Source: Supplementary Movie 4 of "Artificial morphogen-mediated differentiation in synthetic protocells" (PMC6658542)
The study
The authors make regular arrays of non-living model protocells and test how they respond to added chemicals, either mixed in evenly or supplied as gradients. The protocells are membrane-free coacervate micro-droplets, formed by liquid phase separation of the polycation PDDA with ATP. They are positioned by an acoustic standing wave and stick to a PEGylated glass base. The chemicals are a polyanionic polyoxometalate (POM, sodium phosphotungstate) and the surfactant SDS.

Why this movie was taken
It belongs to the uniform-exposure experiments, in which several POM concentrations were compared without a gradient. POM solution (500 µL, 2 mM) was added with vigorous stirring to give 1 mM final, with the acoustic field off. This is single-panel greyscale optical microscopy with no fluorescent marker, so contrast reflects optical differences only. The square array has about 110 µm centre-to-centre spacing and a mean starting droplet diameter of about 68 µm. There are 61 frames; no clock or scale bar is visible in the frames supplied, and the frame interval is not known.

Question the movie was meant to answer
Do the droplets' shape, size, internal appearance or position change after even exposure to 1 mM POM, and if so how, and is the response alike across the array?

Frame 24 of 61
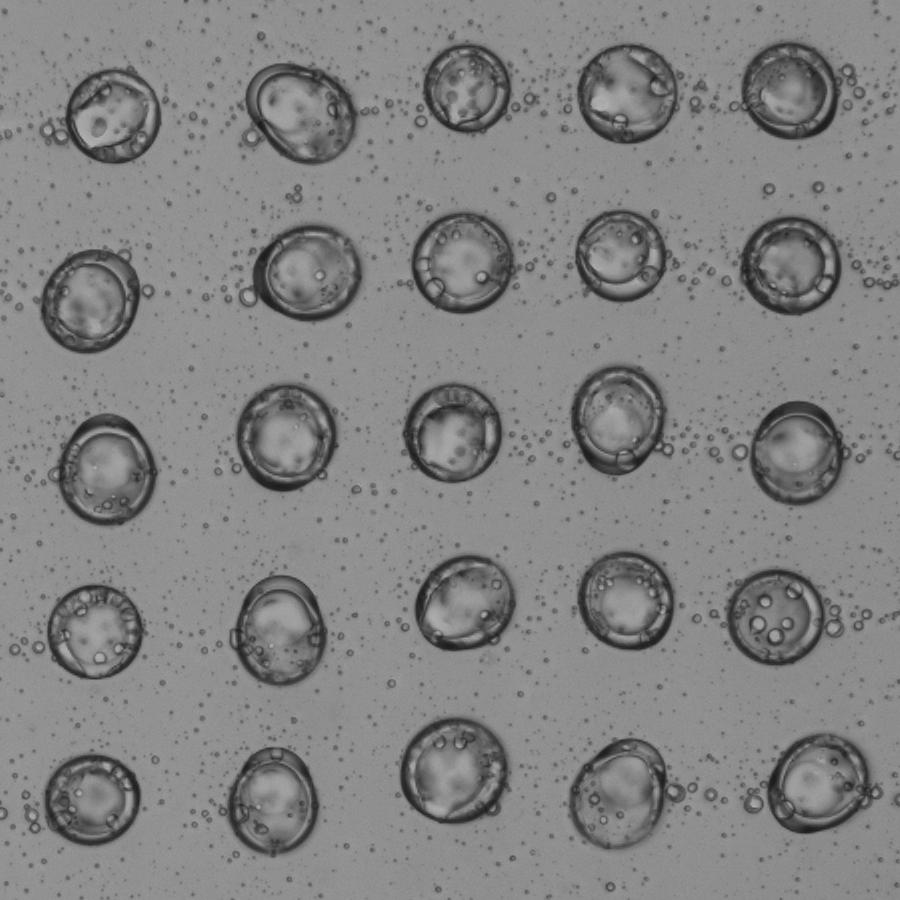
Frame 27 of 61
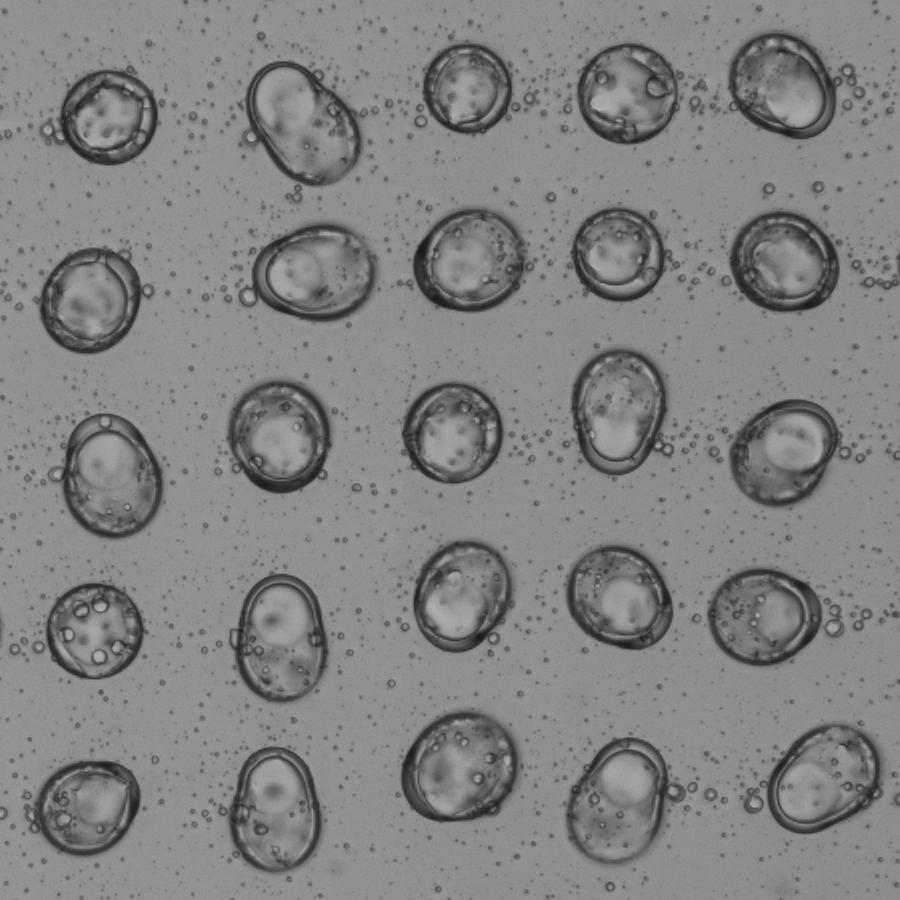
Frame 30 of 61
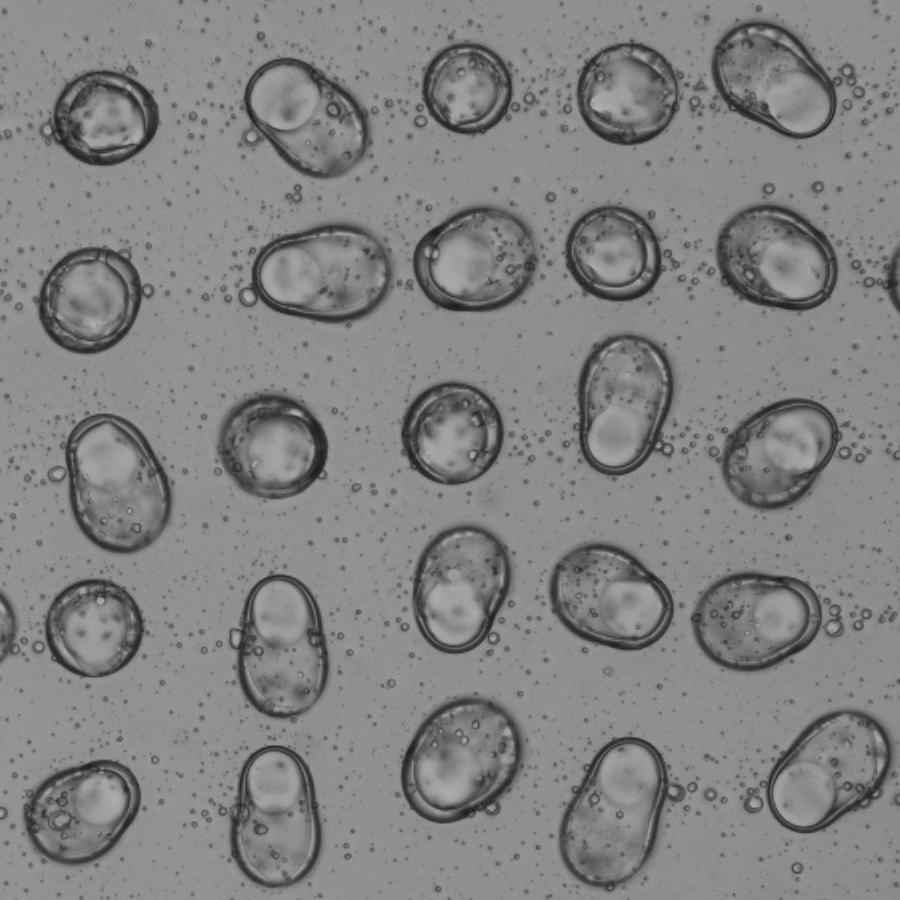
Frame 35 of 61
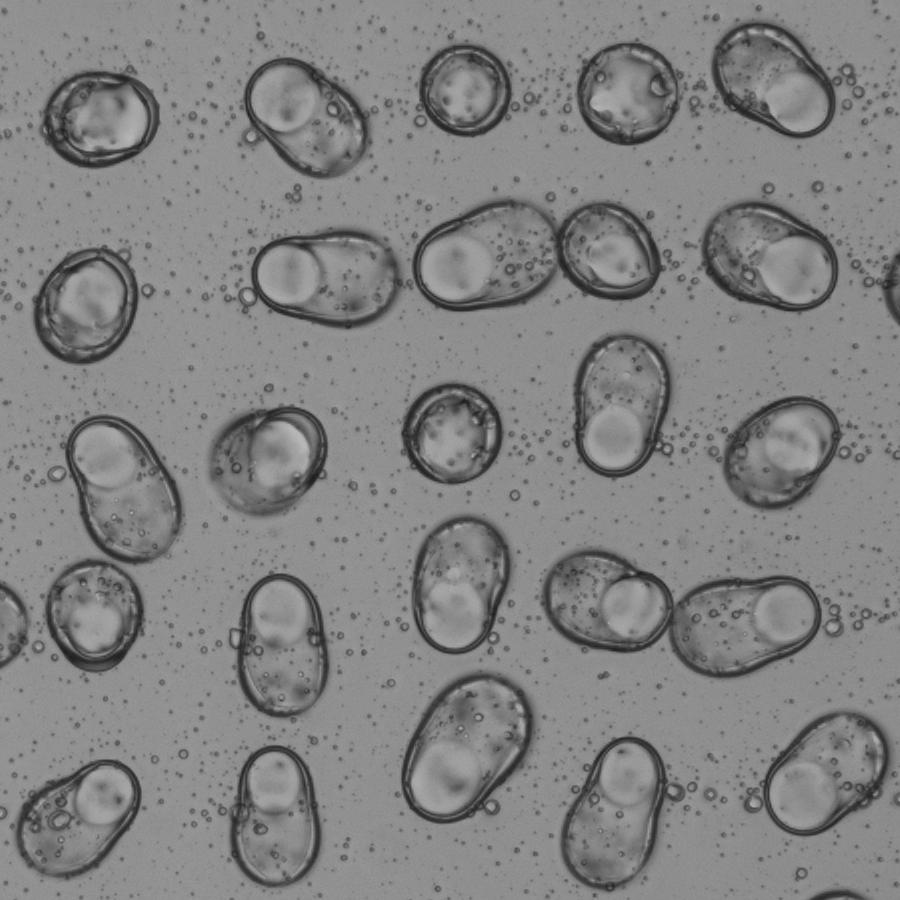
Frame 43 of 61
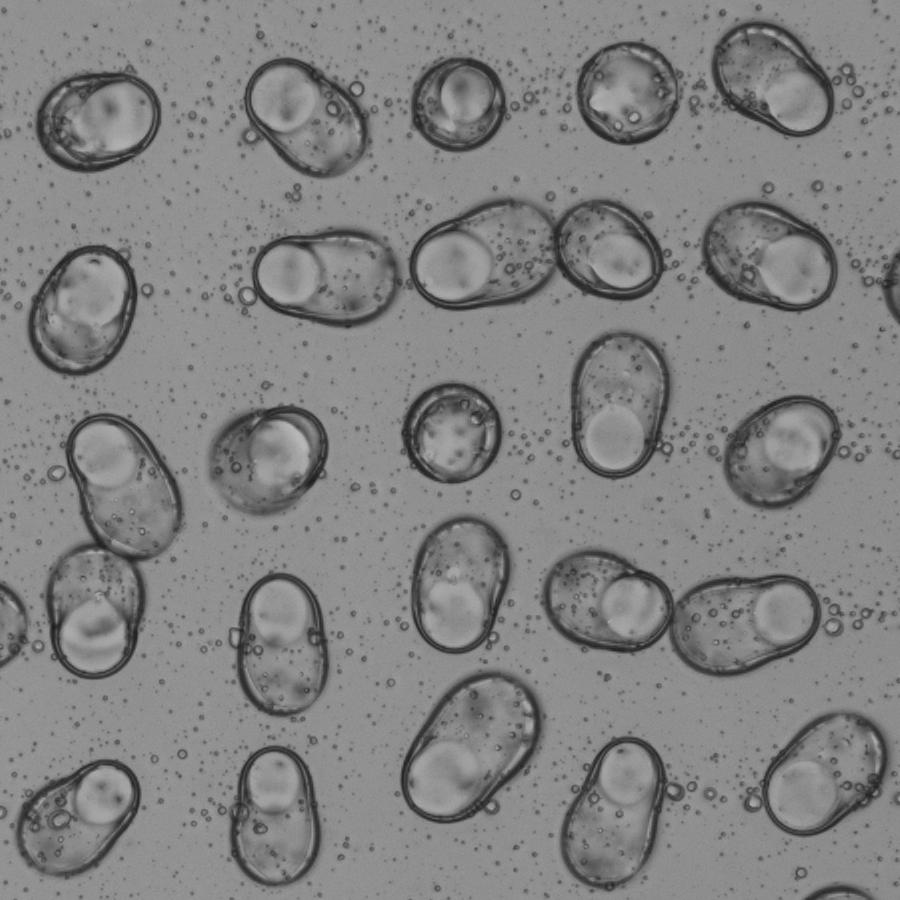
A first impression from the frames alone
Polarised extrusion: a coacervate crescent is spent as a smooth new lobe forms and the old body is carried away. Under uniform POM a symmetric droplet breaks symmetry and lengthens along one axis. Seen: a dark crescent gathers on one side, bulges past the body with shoulders, then thins as a smooth clear lobe appears next to it, while the speckled older body moves away almost without widening. Inference: a stiff older skin opens locally, and fluid coacervate driven out by osmotic pressure reacts with POM to make new wall, so growth is a one-site extrusion and not general stretching. This resembles bud or tip growth without any biological machinery. Notes on companion doses say that 2 mM stays round and 0.5 mM stays multi-compartment, so it may need an intermediate skin strength.

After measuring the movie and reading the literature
Tall vesicles probably tip over, not extrude sideways
Artificial droplets treated with a tungsten salt seem to push out a new lobe from a dark crescent, but more likely they grow upwards on a stuck base and fall over, as the source paper says; the clearest evidence against a fixed extrusion site comes from one of 25 vesicles.

What could not be tested comes first: the movie has no height information and no skin label, so neither toppling nor extrusion is proved, and the growth mechanism is untested.

The appearance the first reader described is real. With 1 mM POM, vesicles develop a dark crescent on one side, then shoulders, then a smooth clear lobe, while the speckled body moves away; a crescent was measurable in 14 of 25. Between frames 20 and 60 the long axis grows by a median of 40 per cent and the short axis by 7 per cent. Twenty-one of 25 end above aspect ratio 1.15, in scattered directions.

The proposed cause, one opening in a stiff skin that extrudes new wall, is not supported. In 1 of 25 vesicles (row 3, column 2) the crescent swings about 156 degrees between frames 24 and 35, with the displacement of the body swinging too and staying roughly opposite. A fixed opening should keep its place. In that vesicle the far rim also loses two thirds of its sharpness while the near rim stays sharp, so the body leaves the focal plane. The crescent is better read as the base seen beside a leaning body (inference). This vesicle is atypical, ending at aspect ratio 1.13, and in 12 of 14 measurable vesicles the crescent moves less than 90 degrees.

Lengthening is faster in its second half in 16 of 20 vesicles, and after 95 per cent of final length it is 0.4 px per frame or less in all 20; one recoils. That suits an object landing on glass. In one fluorescence image in the paper the polycation is thick around the small lobe at the end, which does not fit a used-up reservoir.

The source paper states that growth at 1 mM 'occurred vertically followed by collapse of the elongated microstructures onto the substrate', attributed to adhesion. Captions say droplets are strongly stuck, and that unattached ones give only spheres. Elongation is present in the 0.625 mM gradient movie, 1 of 4 opened, and absent, at most 1 of about 25 per frame, at 0.5, 2 and 20 mM.

Against my reading: blur at the far rim does not recover after the supposed landing, and a fixed lobe end, bodies passing over glass spots, and interior marks moving with the rim fit extrusion too. Supplementary Figure 10 and Figs 2-5 were not viewed as images. I put toppling at 0.78. The event is already in the source paper, and little is left as new.

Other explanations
A. One-site in-plane extrusion (first reader), about 0.08. For: fixed lobe end, little widening, interior marks about as fast as the far rim (near half about 7 px/frame, rim about 6, in R5C2 and R1C2), crescent steady in most measured vesicles. Against: crescent migration in 1 of 25 (R3C2); abrupt stops in 20/20; Fig. 1e shows a bright, thick RITC-PAH layer at the small lobe at the end, so polycation is not used up there (1 vesicle).
B. Wall growth at the base while upright, then toppling, about 0.10. It lies along the viewing axis; no test here for or against.
C. Uniform in-plane stretching, about 0.02. Against: near-half features do not move at about 0.35 of rim speed in R5C2, R1C2 and R4C2; for it, R5C4 near-half values are slow, but glass spots contaminate them.
D. Drift, flow or focus artefact, about 0.02. Against: scattered directions, fixed satellites, neighbours stopping at different times.

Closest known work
Nearest: PMC6658542 (opened, source): same movie, vertical growth on an adhering base then collapse, dose dependence. Left as new, as far as read: only the crescent description, its swing in 1 of 25 vesicles, and frame-level lengthening and stop kinetics in 20.
PMC9910039 (opened, passages): the authors' account; elongated and spherical vesicles on glass by POM dose; no elongation mechanism in the passages returned.
PMC6941959 (opened, passages): Ru-POM coacervate vesicles in arrays; no elongation passages returned.
PMC8706551 (abstract only): adhered lipid vesicles where adhesion change can induce budding; different membrane.
PMC12423651, PMC10100542 (abstracts only): chemical gardens with osmotic fracture or membrane tubes; the analogue if extrusion were real.

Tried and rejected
Far-to-near rim sharpness as a landing test came out against a simple landing (0.97 to 0.56, no recovery). Automatic crescent angle: trusted only for R3C2 after a visual check. Interior feature speeds do not separate rotation from extrusion; R5C4 is contaminated by glass spots, rim positions failed in R4C2 and R5C4, and the R5C2 tip failed. Movie 6 fractions are rough. The 20 mM movie shows a few shifted but not elongated vesicles. An image check of S10 was not done (call limit).

